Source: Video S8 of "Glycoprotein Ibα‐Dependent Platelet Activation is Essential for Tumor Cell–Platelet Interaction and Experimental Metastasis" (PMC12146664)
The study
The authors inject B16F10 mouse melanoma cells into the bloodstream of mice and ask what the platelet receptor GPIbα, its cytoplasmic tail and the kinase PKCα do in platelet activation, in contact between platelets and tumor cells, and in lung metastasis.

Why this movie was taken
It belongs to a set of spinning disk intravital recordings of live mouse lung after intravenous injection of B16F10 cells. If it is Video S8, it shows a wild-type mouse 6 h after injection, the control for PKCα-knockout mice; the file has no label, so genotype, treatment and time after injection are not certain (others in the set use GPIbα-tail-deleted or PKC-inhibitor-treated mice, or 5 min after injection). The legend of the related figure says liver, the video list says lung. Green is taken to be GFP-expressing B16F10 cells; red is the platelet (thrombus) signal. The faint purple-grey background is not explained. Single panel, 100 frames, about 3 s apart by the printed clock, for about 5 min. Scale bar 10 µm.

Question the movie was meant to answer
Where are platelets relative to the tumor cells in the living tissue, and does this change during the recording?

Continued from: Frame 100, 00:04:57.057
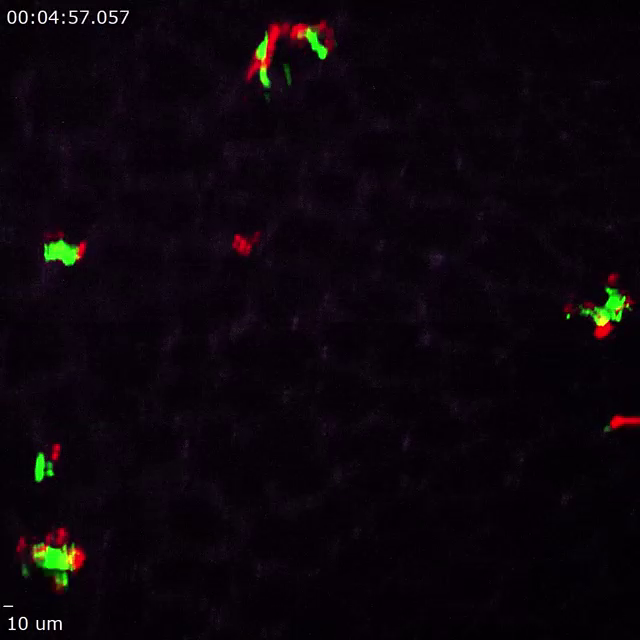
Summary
Injected melanoma cells lodge in narrow vessels, most likely lung capillaries: the dark spaces in the mesh, about 50 µm, match mouse alveoli (58 ± 14 µm in other work, PMC4348649). Platelets can adhere there to tumor cells or to nearby vessel wall. In other work, GPIbα and integrins help platelets adhere and aggregate, the GPIbα tail acts through PKC (PMC11546206), and the aggregates can shield tumor cells from shear and NK cells (PMC6180572).

At 0 s the tumor cells were already arrested with platelets beside nearly every one, so arrest and recruitment preceded the recording. Through 297 s no site lastingly gained or lost platelets, broke up or moved away; the platelet area at each site changed by no more than about 10% between the first and last minute. In another recording of this series, platelet clumps visibly grow several-fold beside tumor cells within about 6 min, so growth on that scale would have been seen here.

The tissue, however, moved repeatedly, within a range of about 18 µm at the left and 8 µm at the right for tumor cells. The left-hand tumor cell switched sides relative to its platelets throughout, often within 3 s (126, 150, 165-171 s). All GFP sites moved together, and all measured left and central platelet sites, including the lone clump, moved together, but the two signals often moved in opposite directions. At 183 s only the GFP-positive cells were smeared, and at 204 s only the platelets. Breathing between separate exposures of the two signals explains this best. No arrangement lasted more than a few frames.

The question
The movie answers it partly. Platelets lie as clumps beside or partly around nearly every tumor cell site, and this does not lastingly change: compare 0, 186 and 297 s. The best view comes when both signals are near the top of their travel, which recurs at 9, 45, 90, 105, 111, 141, 195, 225 and 234 s. A bright clump then lies against one end of the left-hand cell and small clumps along one long side. When the cell is displaced (150 s), its platelets alone form an open ring about its size, so they probably encircle it partly. Platelets also keep the base of the right-hand group through opposite arrangements (0 and 150 s). Exact overlap remains unresolved, because it varies with tissue motion, and contact cannot be separated from stacking in depth. With no knockout comparison and uncertain genotype, treatment and time after injection, the movie alone shows nothing about GPIbα or PKCα.

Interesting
1. Platelets form one lone clump, and a streak with only a small GFP spot at its tip. They may be thrombi outlasting a tumor cell, injury-induced clots, or aggregates on cells outside the optical section. The last is plausible because the streak's spot became distinct only at 27 s, and a tiny platelet-free GFP spot above the left-hand cell only from 48 s; both then came and went with the tissue movement. Their origin is not shown. Deep z-stacks and mice without tumor cells would test this.

2. Platelets in the upper arc span stretches between separate tumor segments, suggesting that thrombus extends along the vessel and perhaps blocks flow. I am moderately confident of the extension, since the platelet crown returns after each thinning, but blockage is a guess. Labeled plasma and a vessel-wall marker would test it.

3. GFP signal in the right-hand and lowest groups is fragmented. It could be squeezed cell processes, shed cytoplasm or debris taken up by phagocytes; in other lung studies, arrested tumor cells shed fragments that myeloid cells ingest. Shedding was not seen, so confidence is low. Nuclear, membrane and myeloid labels, with breathing-gated simultaneous imaging over hours, would distinguish these.

